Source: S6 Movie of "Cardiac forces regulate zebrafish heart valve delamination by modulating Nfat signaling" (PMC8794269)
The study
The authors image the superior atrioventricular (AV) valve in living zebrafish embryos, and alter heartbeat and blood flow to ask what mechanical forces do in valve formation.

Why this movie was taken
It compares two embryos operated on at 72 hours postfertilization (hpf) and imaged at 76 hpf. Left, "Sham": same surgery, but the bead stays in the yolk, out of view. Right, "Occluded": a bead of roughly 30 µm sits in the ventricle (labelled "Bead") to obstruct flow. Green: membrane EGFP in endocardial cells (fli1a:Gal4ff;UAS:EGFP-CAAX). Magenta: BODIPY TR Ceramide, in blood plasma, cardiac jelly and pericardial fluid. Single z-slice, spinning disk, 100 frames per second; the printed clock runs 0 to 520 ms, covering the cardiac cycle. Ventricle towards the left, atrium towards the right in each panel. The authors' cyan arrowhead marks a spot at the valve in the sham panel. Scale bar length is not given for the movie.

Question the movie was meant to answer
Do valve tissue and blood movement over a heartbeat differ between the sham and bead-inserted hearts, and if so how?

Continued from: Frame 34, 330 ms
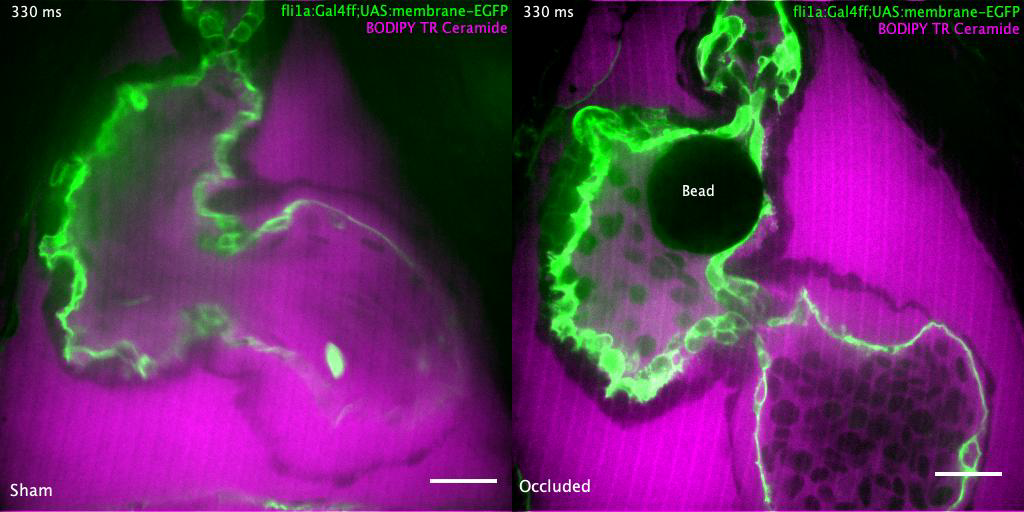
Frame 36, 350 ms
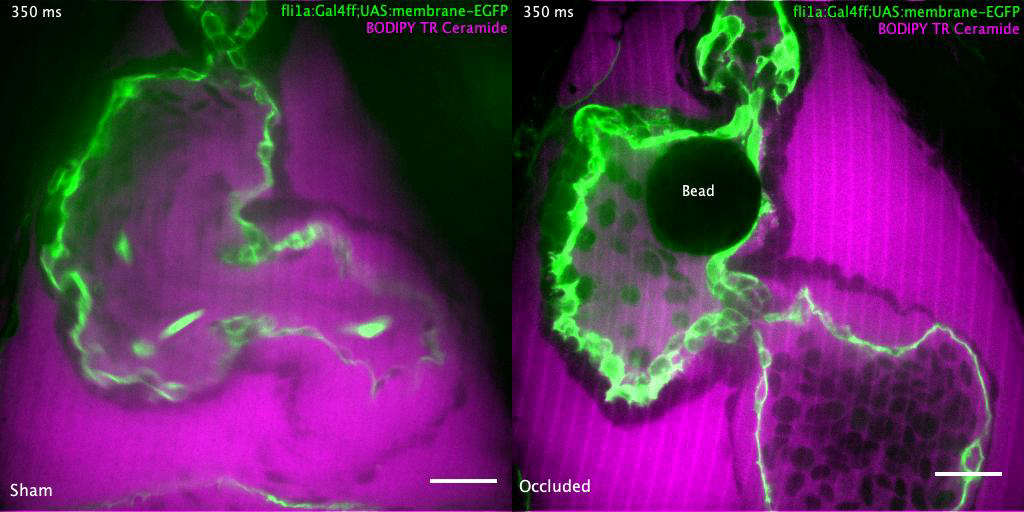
The sham atrium completes its squeeze and most of its blood now passes into the ventricle. Contraction that began in the floor reaches the roof, whose smooth endocardium folds and drops toward the floor by 350 ms, the same order as in the first beat. The ventricle is stretched in response: its lining loses its folds, and the wall between outflow tract and canal moves toward the atrium, carrying both valve clusters with it. The clusters stay apart, so the canal remains open. An EGFP-bright streak enters the ventricle at 340 ms, and compact bright cells lie there by 350 ms, so inflow is probably slowing. Dark cells trace curved streaks along the chamber, hinting that the incoming blood recirculates as it meets the far wall.

The occluded ventricle turns from contraction to relaxation. Its floor starts to move outward again at 340–350 ms, and its few remaining blood cells, sparse and sharp, drift with it. The valve walls stay in contact in this slice and the atrium remains packed, so no refilling through the canal is visible yet.

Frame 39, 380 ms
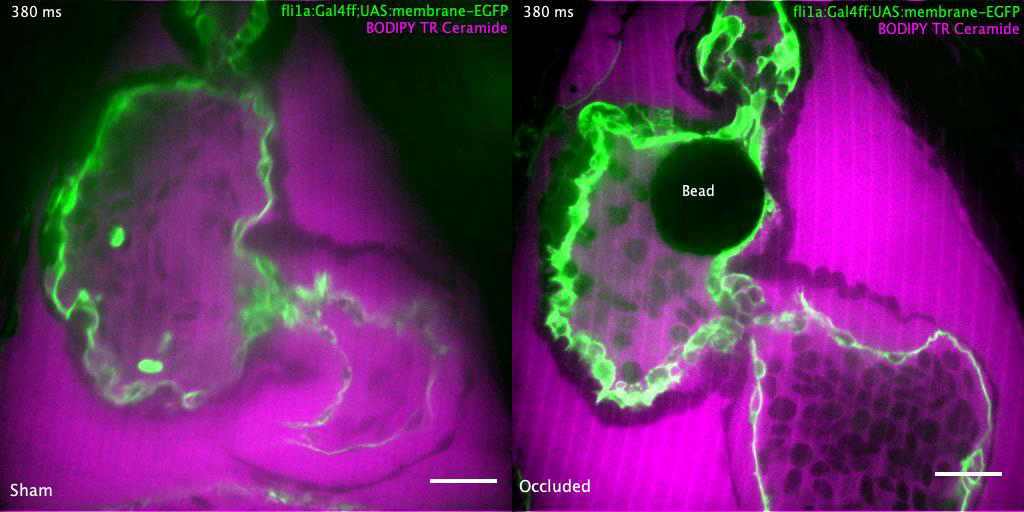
The sham canal closes again at the same phase as in the first beat, about 300 ms later, so this is a repeatable step in each cycle. The valve walls converge steadily from 350 ms, the lower cluster rising with the tissue beneath it while the upper cells sweep down and smear, until they touch at 380 ms. Because both walls approach, including the underlying myocardium, squeezing by canal muscle becomes more likely, though pressure may finish the closure. In the ventricle, EGFP-bright cells become compact and nearly hold position, so inflow has stopped. Meanwhile the atrial floor lining unfolds into a smooth curve and its lumen reopens toward the venous end, so relaxation and refilling begin as the canal shuts. No valve pocket has formed yet.

The occluded ventricle continues to relax, its floor moving outward as at 50–80 ms. A few more oval blood cells appear beside the canal, suggesting slow leakage in or cells drifting into plane. The packed atrial cells and bead barely move, and the valve walls still touch at 380 ms.

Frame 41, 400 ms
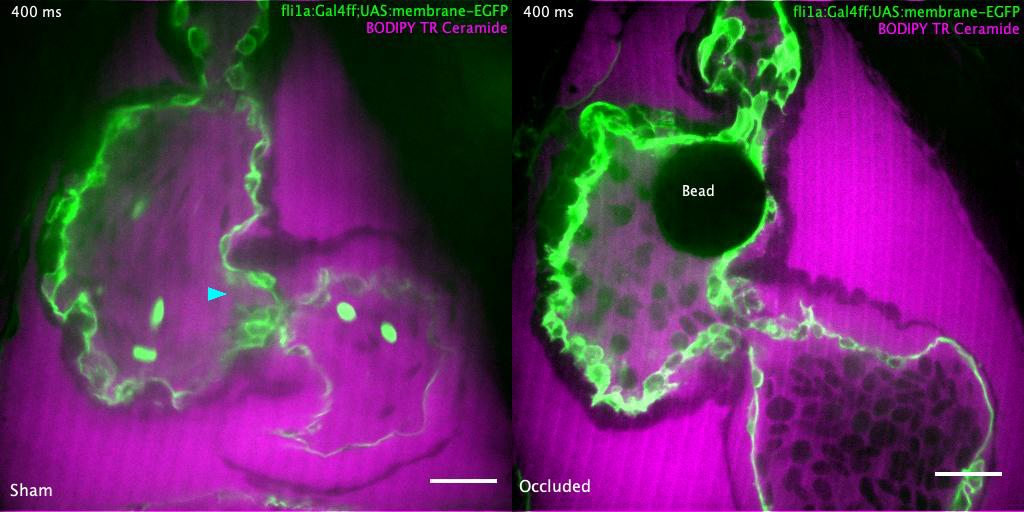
The sham ventricle starts its second ejection, and the rising pressure loads the newly closed valve. The wall between outflow tract and canal moves inward and its endocardium buckles, the outflow neck opens, and dark blood cells blur into streaks leading toward it. One EGFP-bright cell shifts the same way and fades as it leaves the plane. At the canal, the upper valve cells stretch into a thin sheet still joined to the lower cluster, and plasma fills the ventricular-side pocket at the arrowhead from 390 ms. The pocket follows contact and appears as ejection begins, about 300 ms after its first appearance at 90 ms, which supports pressure filling it once the walls have met. In the atrium, two EGFP-bright cells appear as blurs and then sharpen while the lumen widens, so refilling continues behind the seal.

The occluded canal opens again, about 300 ms after its first opening: between 390 and 400 ms a thin plasma-filled channel appears between its valve walls while the ventricle is still relaxing. Blood cells on both sides shift only slightly and no pocket forms. One heart is loading a closed valve as the other is opening its own.

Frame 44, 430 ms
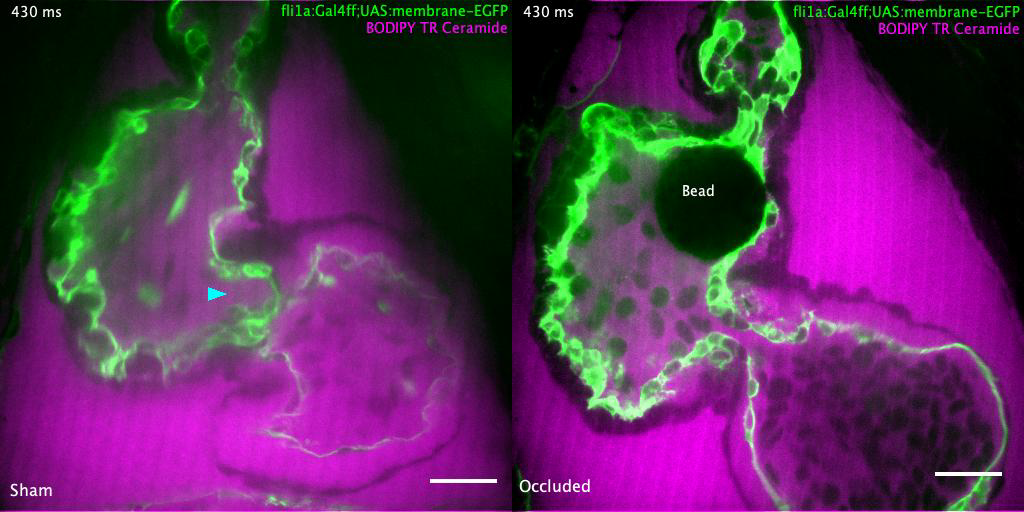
The sham ventricle is now ejecting faster while its loaded valve keeps the canal sealed in this slice. One EGFP-bright cell stays in plane and runs toward the outflow tract, covering more distance in each 10 ms and stretching into a longer streak. A second follows but blurs as it leaves the plane. The walls on both sides of the chamber draw inward and their endocardium crumples. As pressure probably rises, the ventricular-side pocket at the arrowhead deepens, its thin sheet bowing toward the atrium without losing contact with the lower cluster. The atrial roof rises and the far wall spreads outward, so the atrium refills behind the seal.

In the occluded heart, the atrial roof's bow flattens, the far wall bulges and the crowded cells move toward the roof and canal, repeating the 110–130 ms change about 300 ms later. Its rhythm is therefore close to the sham's but offset, and contraction is probably starting in the deep atrium. The gap between its valve walls keeps widening. The bead hardly moves, and no valve pocket forms.

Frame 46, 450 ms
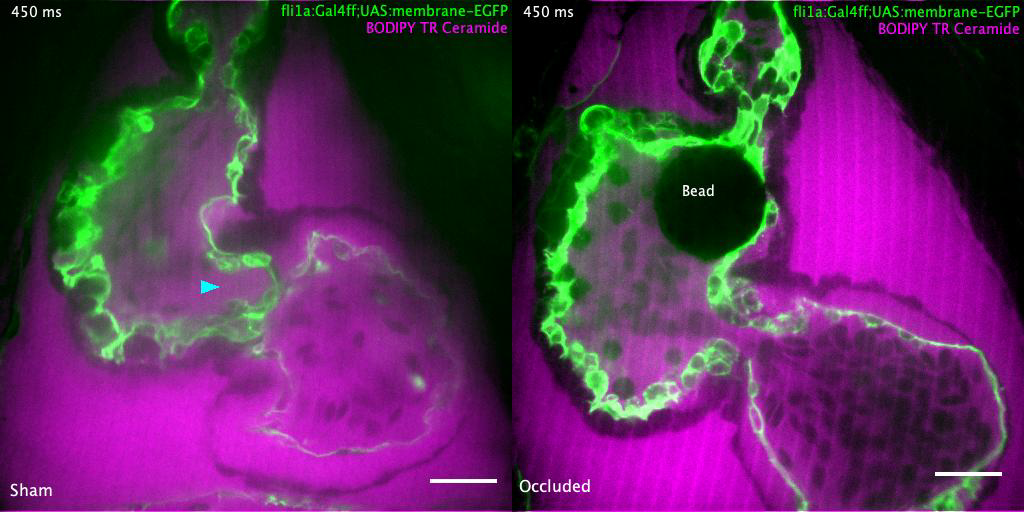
The occluded atrium begins its second contraction, as anticipated at 430 ms and about 300 ms after the first. The roof lining near the canal lifts further, and the crowded blood cells deform into tightly packed, angular shapes, so pressure is probably rising around them. The plasma-filled passage between the valve walls is wide again, and the ventricular cells on its far side lose their sharp oval outlines and smear. Some forward flow is therefore likely. The bead and outer wall barely move, because the ventricle has already relaxed most of the way and takes up only a little more.

The sham ventricle is well into ejection. Its leading EGFP-bright cell has left the plane by 440 ms, and the second moves toward the outflow tract, then slows and fades. As the wall shortens, endocardium above the valve bulges further inward over a widening jelly space, repeating the 150 ms change. The valve sheet remains joined to the lower cluster with its pocket open, so the seal holds in this slice under load, while sharper blood cells in the widening atrium show gentle refilling behind it.

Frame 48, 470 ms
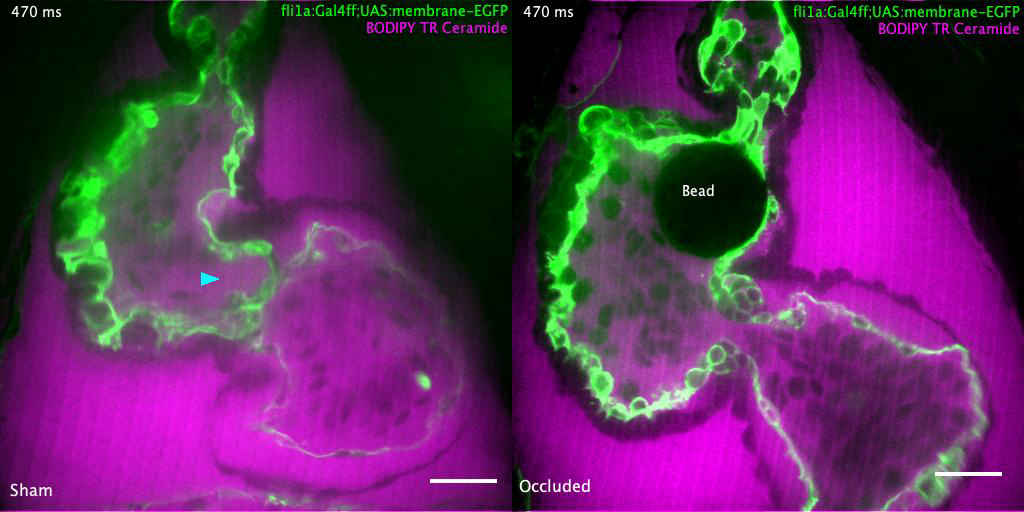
The occluded atrium is now in full contraction, driving blood into a ventricle that had already widened and now expands little further in this slice. Its floor lining moves further inward, its far wall draws in and wrinkles, and its roof lining drops away from the myocardium over a widening jelly space. This repeats the 150–170 ms sequence about 300 ms later, so the atrium keeps a regular beat despite the obstruction. Its packed blood cells blur into streaks, and cells near the canal become easier to separate as the crowd moves. Ventricular cells move away from the canal and many now lie between it and the bead, confirming the forward flow suspected at 450 ms. The valve walls remain apart, while the bead and outer wall stay nearly still. Some streaks run deep into the atrium, so simultaneous backflow toward the veins remains possible.

The sham ventricle is probably ending ejection: its wall has nearly stopped and dark cells become easier to resolve. Its valve sheet stays closed over an open pocket, while the sharp EGFP-bright cell in the atrium hardly drifts, suggesting slow refilling.

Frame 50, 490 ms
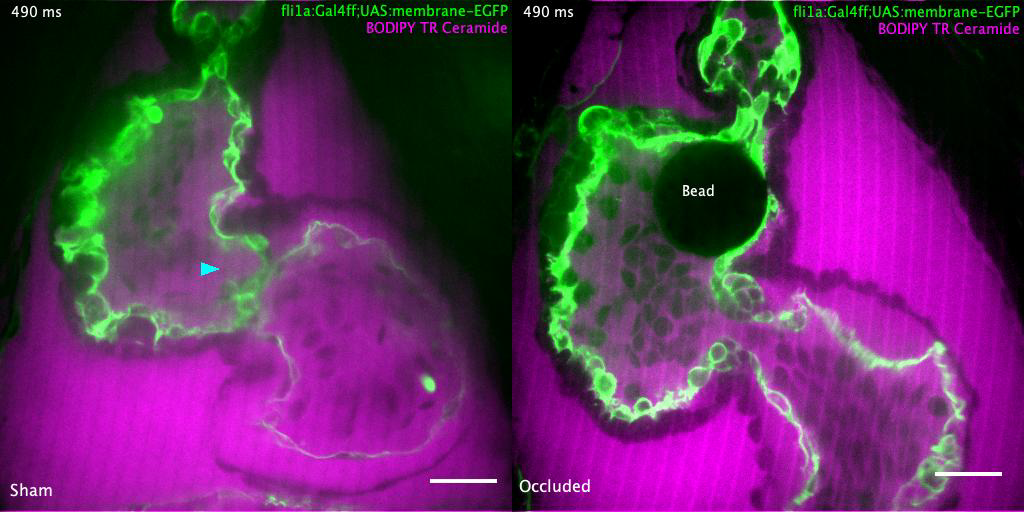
Inflow to the occluded ventricle ends while its atrium is still squeezing. Ventricular blood cells, smeared at 470 ms, sharpen by 480 ms into closely packed ovals between canal and bead, so inflow there has slowed. Yet the atrial roof endocardium keeps bowing deeper over its jelly and the far wall draws in and crinkles. The atrial cells stay blurred in files running toward the far end, away from the canal. The same mismatch appeared at 190 ms, about 300 ms earlier, so it recurs with each beat. The ventricle has stopped widening in this slice, so resistance from the filled chamber probably limits further forward flow, and some blood may go back toward the veins, though its direction remains unresolved.

The sham ventricle appears to leave ejection. The wall between outflow tract and canal moves outward, its endocardial bulge shrinks, and the valve sheet shortens and thickens as its pocket becomes shallower. Falling ventricular pressure probably unloads the sheet, but the valve cells still touch, so unloading again precedes reopening.

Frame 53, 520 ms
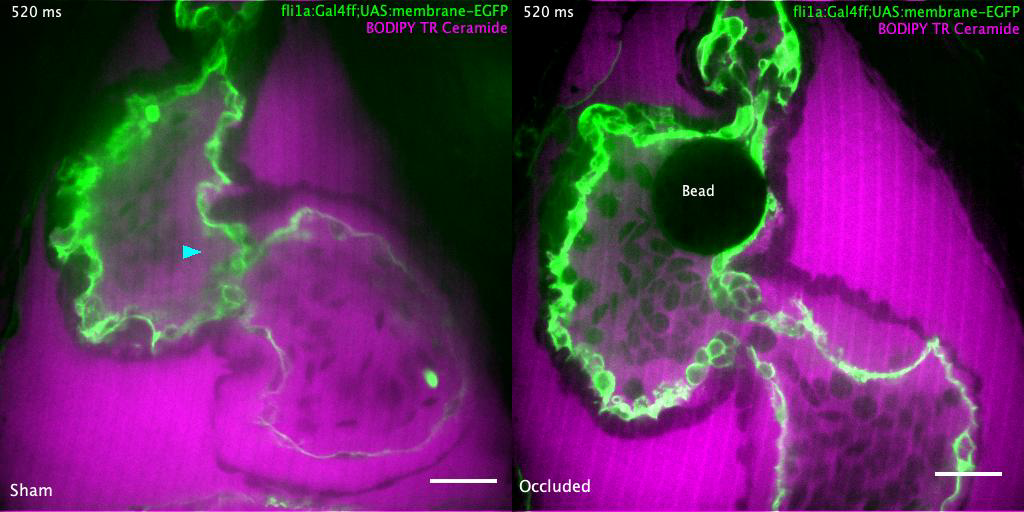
The occluded atrium now relaxes, about 300 ms after its first relaxation, so it keeps a regular beat against the obstruction. Its streaked blood cells sharpen into separate round and oval shapes as flow stops, and the floor lining moves outward and reopens the lumen, while the roof endocardium stays bowed over thick jelly. A blood cell sits almost still between the valve walls from 510 ms, so little blood is crossing and no tight seal has formed there. Bead and ventricular wall barely move.

The sham atrium keeps filling and pushes toward the ventricle, whose valve-side wall shifts away as it relaxes. The valve pocket flattens while its cells still touch, matching the state just before reopening in the first beat.

Over these beats, the sham valve repeatedly opens, meets and loads under ventricular pressure as a bowed, pocketed sheet. The occluded canal also opens and closes once per beat, and its ventricle relaxes and contracts, but the swing is smaller, part of the blood probably goes back and forth, and the tissue meets as rounded clusters rather than a stretched sheet. This is one slice from one heart of each kind.

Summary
The atrium and ventricle contract alternately, and the AV valve must pass blood forward, then seal. In the sham heart, atrial contraction drives blood through an open canal (10–50 ms). The valve walls meet by 80 ms as ejection begins, and by 90–110 ms the upper cells form a sheet bowed toward the atrium over a plasma pocket, probably filled by ventricular pressure. The pocket shrinks from 190 ms and the canal reopens at 230 ms, well before the next atrial push. A second beat repeats this about 300 ms later: inflow at 320–350 ms, contact at 380 ms, pocket from 390 ms, unloading by 490–520 ms.

The occluded heart also beats about every 305 ms, in another phase. Its ventricle relaxes from about 30 ms, its canal opens at about 90 ms, and its atrium contracts at roughly 130–200 ms, filling the ventricle with blood cells. The canal shuts in this slice at about 250 ms as the ventricle contracts; the ventricular floor then moves inward by nearly half the bead's width until 330 ms, while the wall beside the bead moves far less. Blood cells run toward the closed-looking canal at 250–300 ms and become sparse, so reflux through a leak outside the slice is likely. No loaded pocket forms.

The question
Yes, both differ; the movie answers clearly for these two hearts and partly in general. Sham valve tissue swings from open (0, 250 ms) to a sealed, pocketed sheet (130, 400 ms), while blood runs from atrium to outflow tract. The occluded valve is not still: its walls part (150 ms, to nearly a third of the bead's width) and meet again (290 ms), but the swing is smaller and the tissue meets as rounded or drawn-out clusters without a pocketed sheet. Its crowded blood moves into the ventricle with atrial contraction (150–170 ms) and back toward the canal with ventricular contraction (250–290 ms), probably to and fro. Flow was altered and probably reduced, not abolished. One slice from one heart each cannot establish net flow or a complete seal. The bead also touches the wall, so lost flow and restricted wall movement are not separated, and no molecular response is shown. Other work reports that beads obstructing flow block the start of AV valve development [PMC13025464].

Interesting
1. Jelly fills the space left as the atrial lining is squeezed in both hearts: the sham lining pulls far from its muscle at 40–70 ms, the occluded roof at 190 and 490 ms. Thick jelly may normally help a thin muscle empty the lumen. The occluded roof also keeps thick jelly when relaxed, which could reflect altered load or only slice orientation. Test: measure jelly volume over the beat in 3D, before and after bead insertion, including beads that do not block flow.

2. Sham contact (80, 380 ms) comes just before the pocket (90, 390 ms), and both walls converge, so canal muscle may make the seal that pressure then loads. The occluded walls also meet, yet no pocket forms. Contact alone is therefore not enough; either pressure is too low or the leaflet's layers stay joined to the wall. The order is fairly secure, the mechanism tentative. Test: image calcium in canal myocardium with the valve in 3D, and relax that muscle locally.

3. The occluded atrium is crowded with blood cells, yet the heart beats at near-sham rate (about 305 against 301 ms per beat). Pacemaking may tolerate obstruction while cells pool. The rate match is moderately secure from less than two beats; pooling is likely. Test: count labelled red cells volumetrically and record longer rhythms in many embryos, before and after bead insertion.

